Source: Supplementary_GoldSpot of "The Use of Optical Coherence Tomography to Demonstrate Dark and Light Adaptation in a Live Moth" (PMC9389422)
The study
The author uses an ophthalmic OCT scanner (Topcon 2000, 850 nm near-infrared) to image the superposition compound eyes of live, wild-caught moths non-invasively through the wall of a clear polypropylene pot, and to compare dark and light adaptive states.

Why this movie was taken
It is one of two time-lapses made to visualise adaptation to light in a single eye. The file name suggests a Gold Spot moth; the exact species is not stated. Moths were kept in the dark for at least an hour, scanned first in a dark room, then exposed to room light and a white LED (about 1,500 lux). Single greyscale panel: a cross-section of the eye, brighter where more near-infrared light returns. From outside inward the eye has a crystalline cone layer, a clear zone and a rhabdom layer; the time-lapse was arranged on the back of the cone layer. The first frame is labelled fully dark adapted, 0 mins; the last frame supplied has no clock. The moth may move between scans. No scale given.

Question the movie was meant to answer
Does the OCT appearance of the eye change after the light comes on, and if so where and when?

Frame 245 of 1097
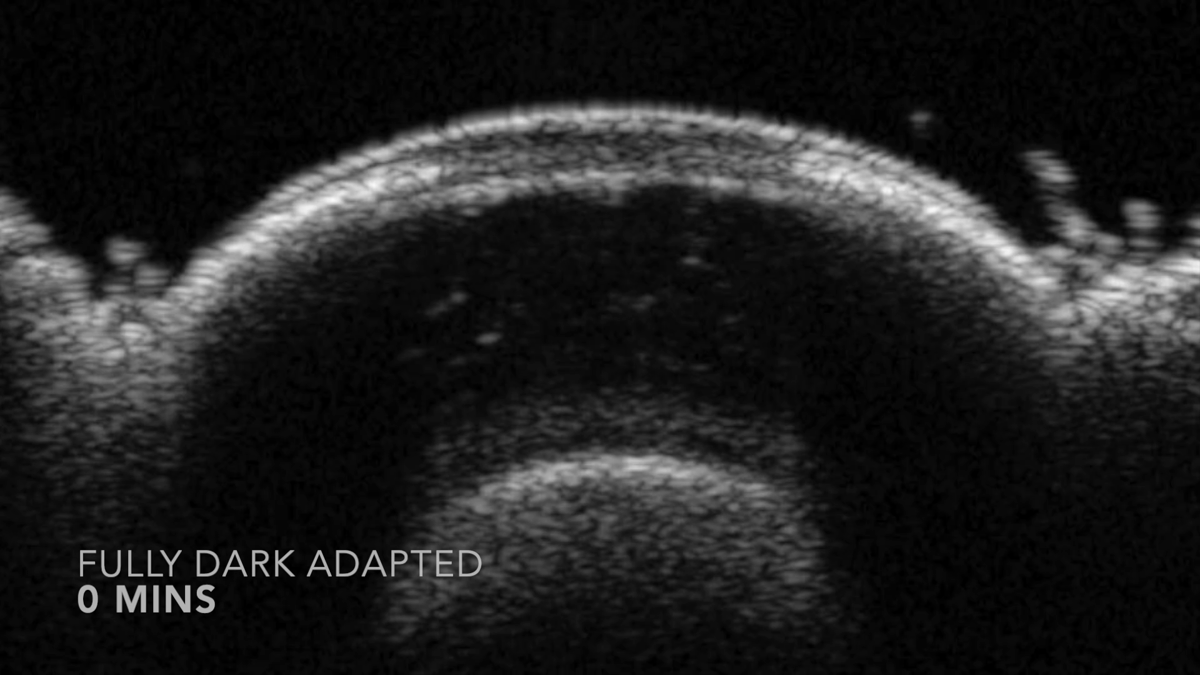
This is the superposition eye of a live moth, an organ built to pool scarce light. Beneath the cornea, each ommatidium has a crystalline cone; behind the cones lies the clear zone, and deeper still the rhabdoms, where photoreceptor microvilli hold the visual pigment. In such eyes generally, the cones of many ommatidia redirect light across the clear zone onto one rhabdom. Sensitivity is controlled by screening-pigment granules in the pigment cells: in darkness they are withdrawn between the cones, and in light they spread inward, cutting off oblique rays and protecting the receptors. The experiment asks whether that shift can be detected by near-infrared backscatter, without cutting the eye.

Here the eye is dark adapted, as labelled. The cornea and cone layer form a layered, strongly scattering shell, ending in a fairly sharp inner edge. The clear zone behind returns almost no light apart from a few flecks of unknown origin, so little scattering material lies in it, as expected if pigment is held among the cones. Light still reaches the rhabdom layer, which shows as a hazy outer band over a brighter curved boundary, possibly its tracheal tapetum. Only its central part is visible, probably because the beam penetrates poorly through the oblique flanks. The back of the cones is the place to watch.

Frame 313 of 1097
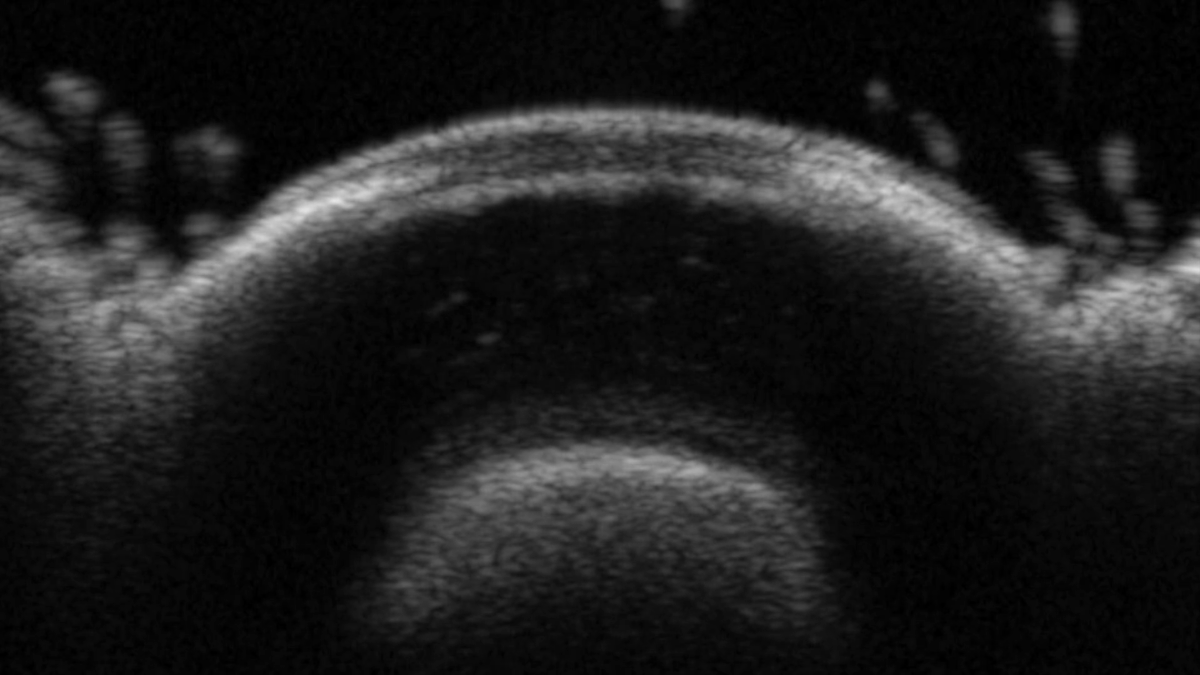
The eye shows no convincing sign of light adaptation yet. The cones still end in a distinct inner edge, the clear zone behind them is still nearly empty, and near-infrared light still reaches the rhabdom region and its deep boundary. If screening pigment had begun moving inward in bulk, the back of the cones should thicken or brighten into the clear zone, and no such band has appeared.

The dark-adapted view held unchanged, then began dissolving into another scan. Bristle-like structures, probably scales or hairs around the eye, fade in at both margins, while the clear-zone flecks dim without moving. The softer cone layering and the broader, slightly shallower rhabdom boundary are therefore best explained by two overlapping scans, perhaps of slightly different sections after the moth moved, rather than by tissue rearrangement.

With the clock gone, this frame cannot tell us whether the light is on. Pigment granules may already be shifting on too small a scale to detect here.

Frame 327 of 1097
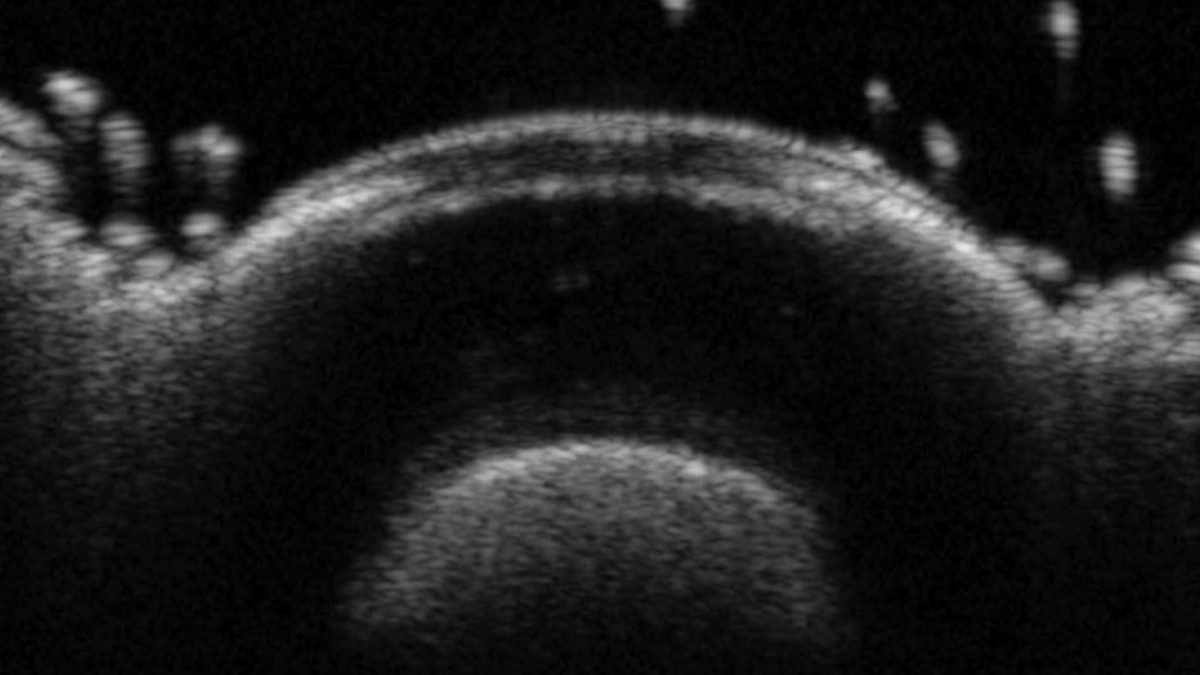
The eye still looks dark adapted: its optical path from cones to rhabdoms remains open. The cones end in a crisp inner edge, no scattering band extends behind them, and the clear zone is still almost empty. Enough near-infrared light crosses it to return a sharp, bright arc from the rhabdom region. Any pigment movement so far is therefore too small to detect this way, or has not begun.

The new scan has now replaced the old one, supporting the overlap explanation: some scales beside the eye vanish in place while others sharpen, and most clear-zone flecks fade without travelling. Those flecks are thus probably local structures cut by one section, rather than migrating pigment. The outer rhabdom haze is also weaker, but a different plane or angle of section could explain that. Without a clock, the lighting state remains unknown.

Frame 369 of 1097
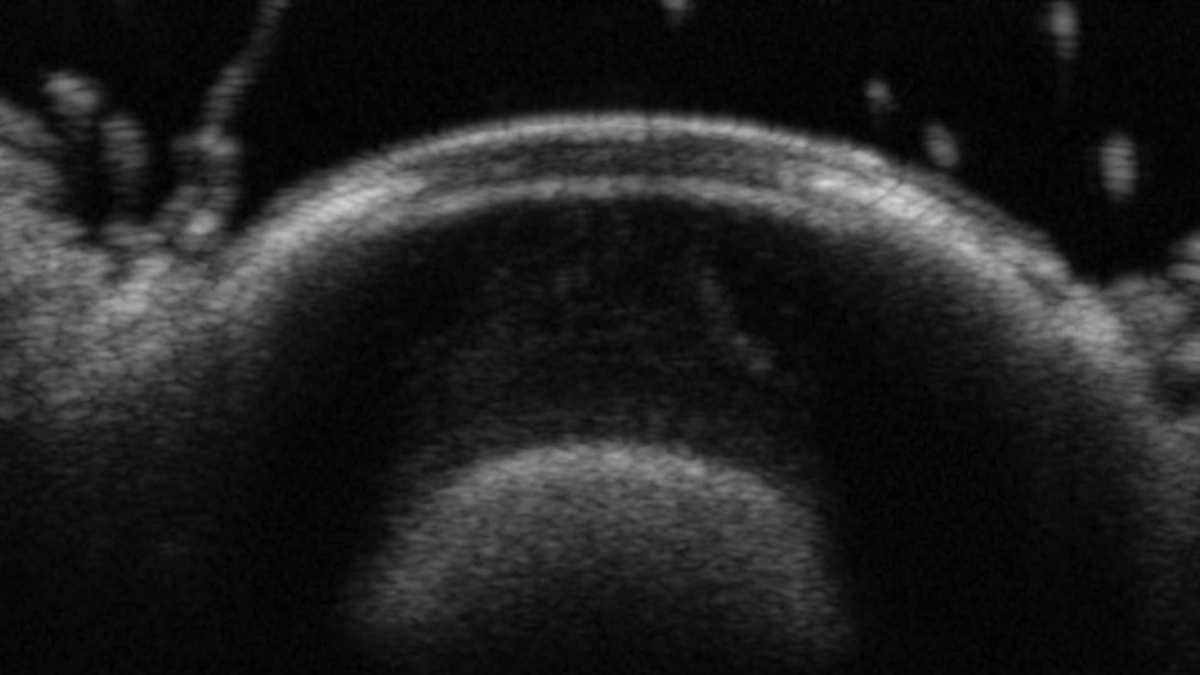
The scan that held through most of this interval carries a "3 mins" clock, so the eye was still open-path and dark-adapted in appearance three minutes in, presumably three minutes after the light came on. Screening pigment had not advanced enough to form a scattering band, and the cones end at the same depth below the cornea as at 0 minutes. That is a slow start beside small tortricid moths, whose superposition pupils begin closing 2–4 seconds after strong ultraviolet light comes on (PMC13086707). Species and lamp differ, however, and pigment shifting only among the cones might not alter backscatter.

The next scan is now blending in. A long shaft, perhaps a bristle or part of the antenna, fades in beside the eye, and the opposite eye margin reaches farther out, so the section or the moth's posture has probably changed. The clear zone gains a faint central haze and an oblique streak. Both lie apart from the cones, whose inner edge stays distinct, so they do not match pigment spreading inward from that edge. The streak may be a trachea or cell strand cut by this new section.

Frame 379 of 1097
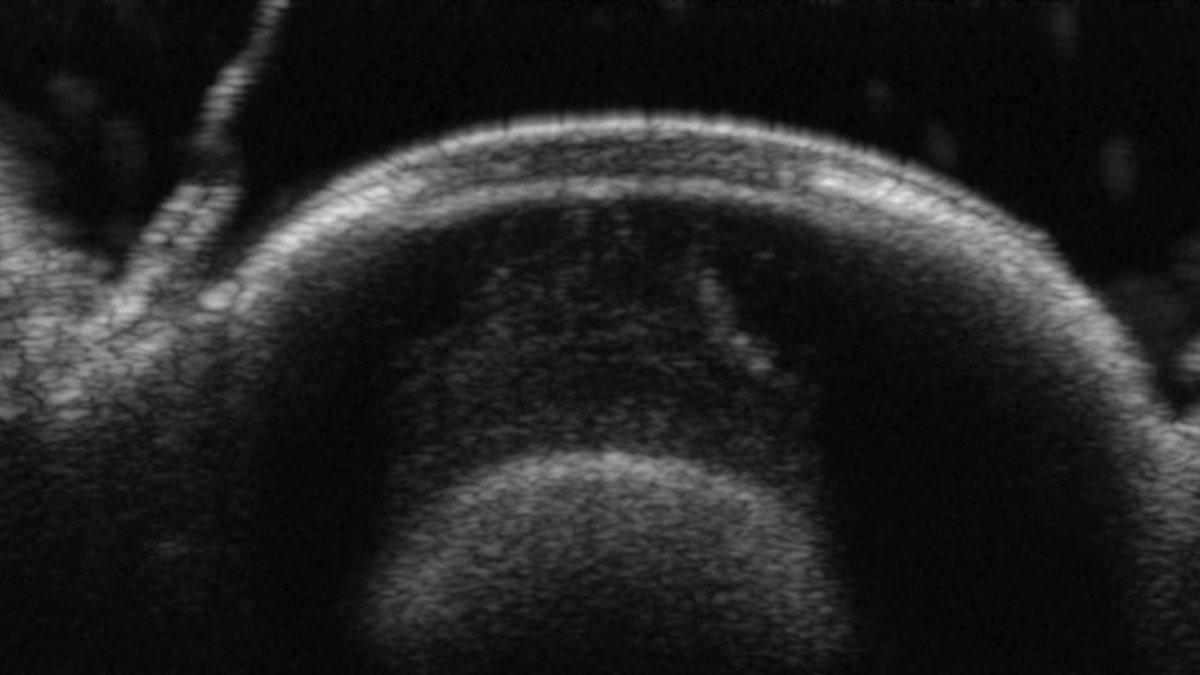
The eye still shows no pigment advance behind its cones. As this new scan, presumably later than 3 minutes, almost replaces the old one, the cones keep a thin, distinct inner edge, and the rhabdom region still returns a bright arc through the clear zone. Near-infrared passage alone cannot exclude pigment shifts, because screening pigments often absorb much less at 850 nm than in visible light.

The clear zone's central haze and oblique streak strengthen in place as the old scan fades, so both belong to the new scan. The haze runs from near the cones to the rhabdoms, within roughly the same central window through which the rhabdoms are visible. This fits weak scatter from cell columns or tracheae in a well-penetrated section better than a pigment front, although a diffuse early response remains possible.

Beside the eye, a thick, textured base below the thin shaft now makes an antenna more likely than a bristle, and a changed section or posture still explains its appearance.

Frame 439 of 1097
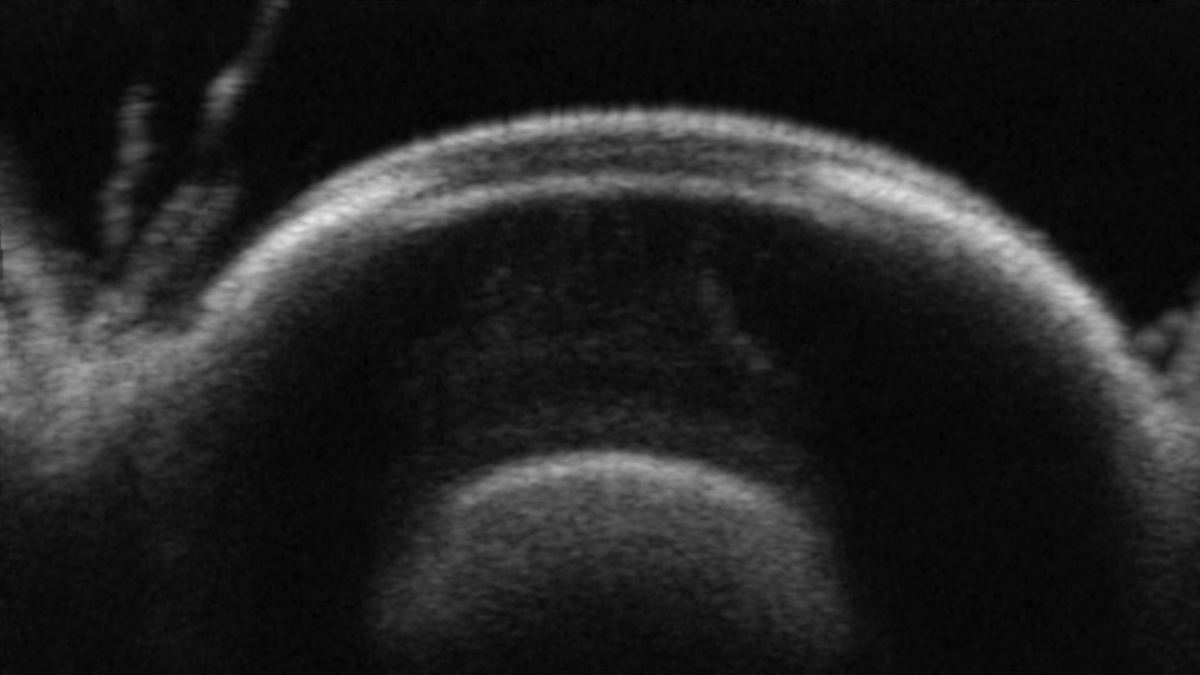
The eye at 4 minutes, the time now given by the clock for the scan that dominated this interval, still shows no pigment front. Its cones end in a distinct inner edge with the dark clear zone directly behind, and the depth from cornea to cone edge has not visibly grown. The screening pigment has therefore either not left the cones in bulk or moved too little to alter backscatter.

As the next, still undated scan blends in, the clear-zone haze and oblique streak dim in place. A progressive pigment response should persist or build from the cones inward, so this weakens my diffuse early-response suggestion and favours structures caught by one section. The sharper rhabdom arc shows that near-infrared light still reaches that depth, though section angle could account for the sharpening.

Beside the eye, a second shaft appears as the first fades, probably an antenna in a new position or section. The slight blurring of the cone layers fits overlap of two scans.

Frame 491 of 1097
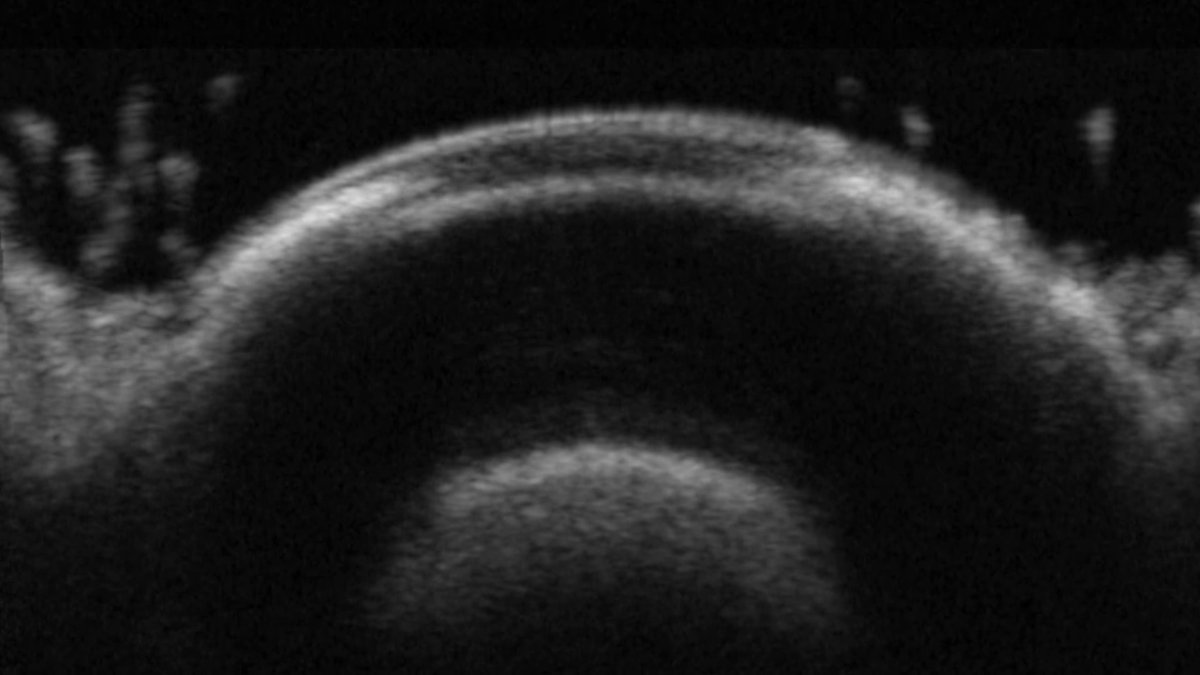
At 5 minutes, the clock reading for the scan that held through most of this interval, the eye still keeps its dark-adapted layout. The cones end in a distinct inner edge, the dark clear zone begins directly behind it, and the rhabdom region returns a bright arc. Screening pigment has therefore still not formed a detectable band behind the cones. The oblique streak was absent from this scan and the central haze much weaker, which further favours structures caught by particular sections over a building pigment response.

The next, undated scan is now blending in, with many scales or hairs appearing at both eye margins, so the moth's posture or the section has probably changed again. The cones' inner edge looks softer, especially toward the flanks, and the rhabdom arc is duller and less crisp. Early pigment spread could soften that edge, but the cornea and surrounding scales blur as well, so overlap of two differing scans is the simpler explanation. If pigment is responsible, the softening should persist and deepen once the new scan stands alone.

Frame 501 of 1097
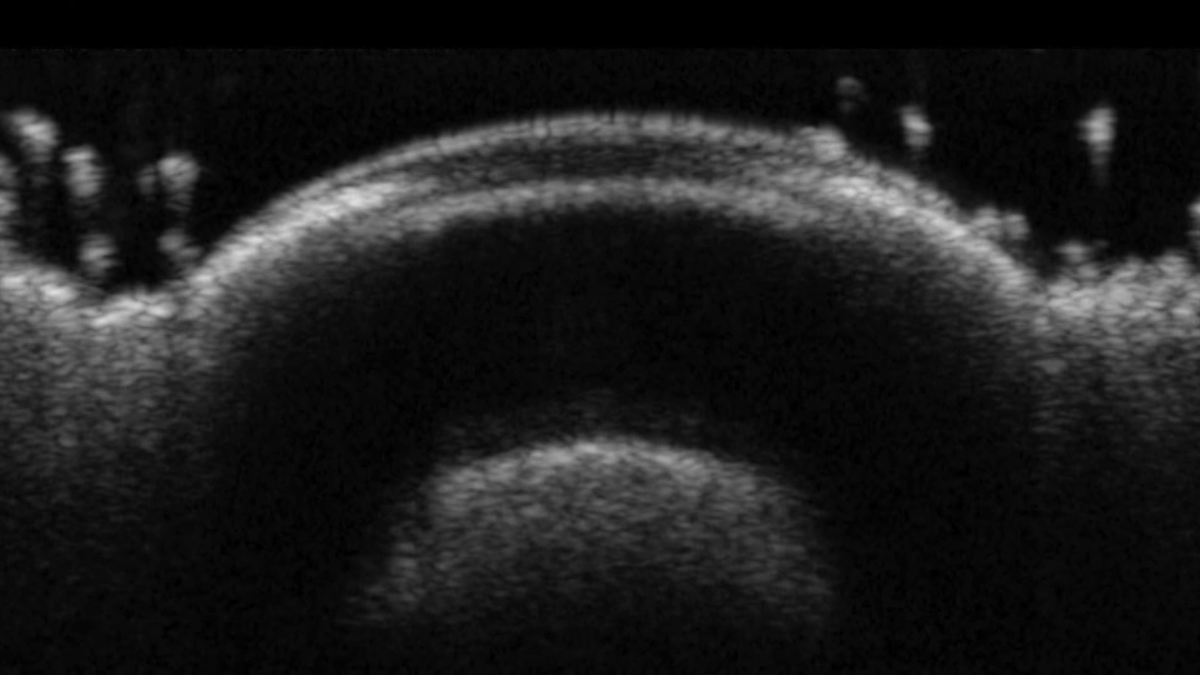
The eye has still not formed a clear pigment band behind its cones, now that this later scan stands almost alone, presumably just past 5 minutes. Much of the softening I flagged did come from overlap, since the cornea and surrounding scales sharpened as the old scan faded. Across the centre, the cones again end in a definite, finely serrated edge, and the clear zone behind them is dark, its faint arcs having vanished in place.

Some softness remains: scatter from the cone layer tails off gradually inward, mainly toward the flanks. A first small release of screening pigment could do this, but the eye is also cut differently here, with one margin drawn inward, and oblique ommatidia would blur the edge in the same way. Pigment would have to build from the cones inward in later scans to be convincing.

The rhabdom boundary still returns light at much the same depth, so the near-infrared path stays open.

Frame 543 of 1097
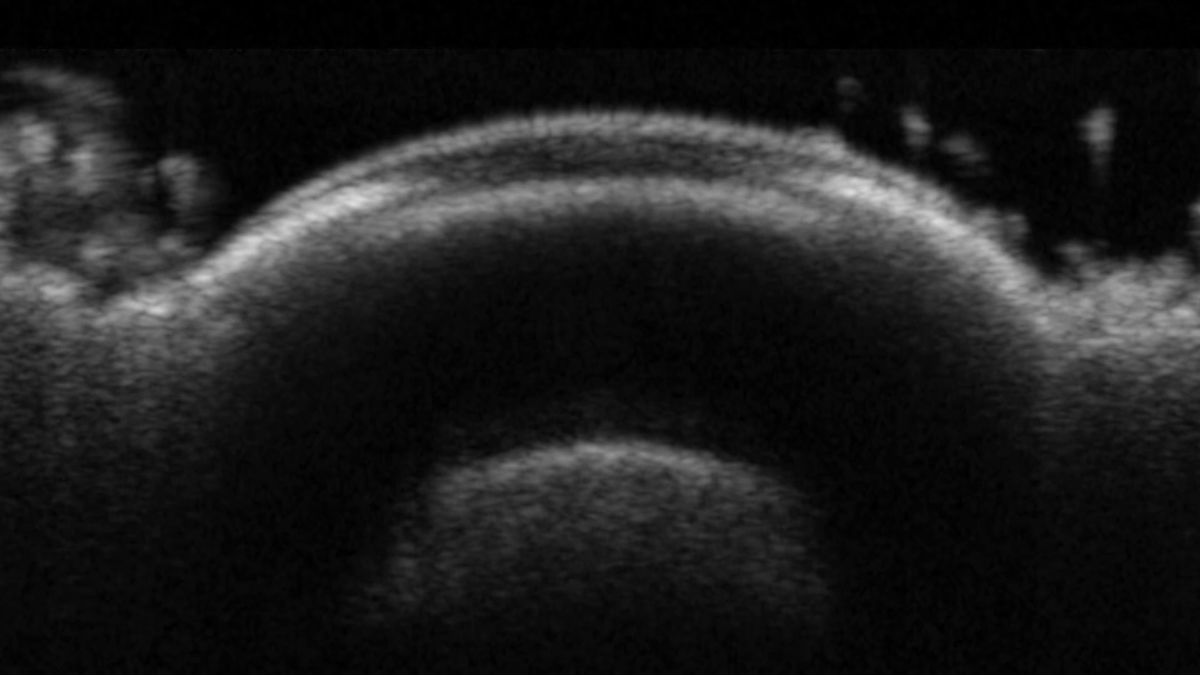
At 6.5 minutes, the clock reading for the scan I had placed just past 5, the eye still has its open, dark-adapted layout. The cones end in a definite central edge only about 4–7% deeper below the cornea than in the earlier scans, a difference small enough for a changed section to explain. A single scan is being held, so it cannot show whether the softness toward the flanks is growing.

The next, undated scan now blending in gives the first plausible hint of screening pigment leaving the cones. Scatter behind the cones thickens and tails into the outer clear zone, across the centre as well as the flanks, while the cornea stays nearly in register and fairly crisp. The rhabdom region also dims without a second arc appearing, so the incoming scan probably returns less light from there. Pigment granules spreading inward could cause both, by scattering or absorbing light on its way in and out.

New scales or hairs at the eye margin show that posture or section has changed too, and overlap broadens edges. A persistent band once this scan stands alone would strengthen the case.

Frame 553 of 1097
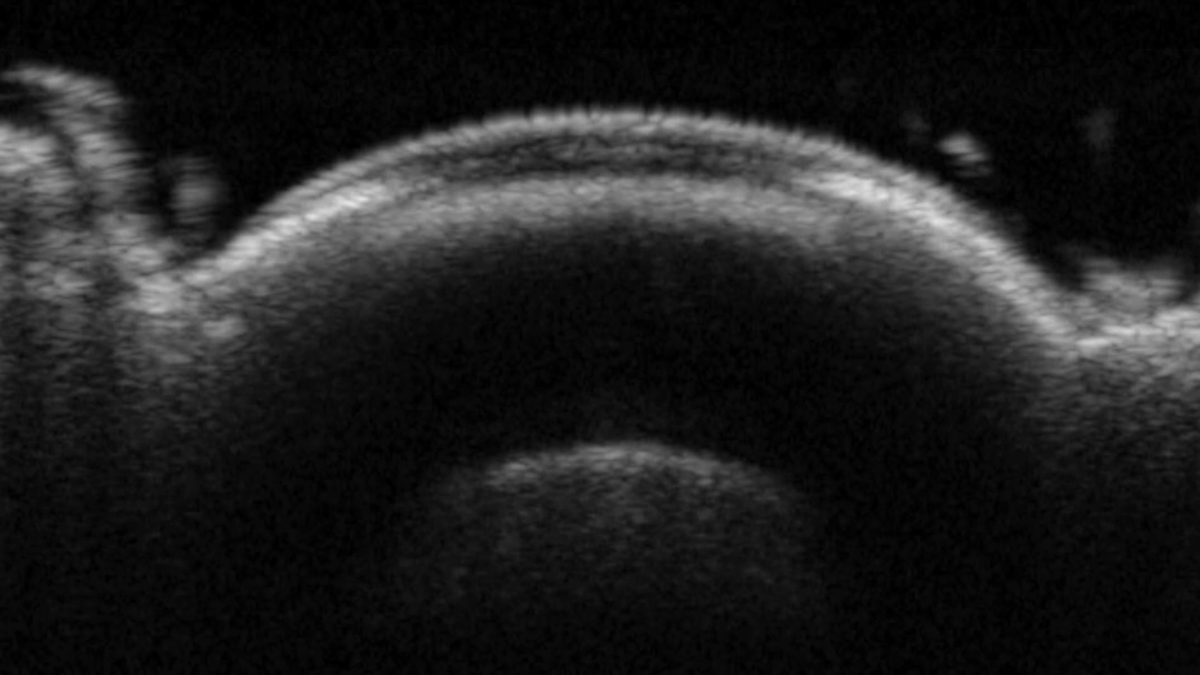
The eye now gives its best evidence so far that screening pigment is moving out from between the cones. As this later scan nearly replaces the 6.5-minute one, the cornea sharpens into fine serrations, yet the scatter behind the cones stays broad and tails into the outer clear zone across the centre as well as the flanks. Overlap therefore no longer explains the band well. Pigment granules spreading inward along the pigment cells would put scattering material there, and would begin to shield the rhabdoms from oblique light.

The rhabdom region returns a dimmer, narrower arc at the same depth, while the cornea stays bright, so the loss is not a general drop in signal. Scattering or absorption by the advancing pigment could cause it, though changed scales at both eye margins mean a different section or beam angle could contribute. The fade hides the true speed of migration; the response probably became detectable after 6.5 minutes, and later scans must show the band deepening.

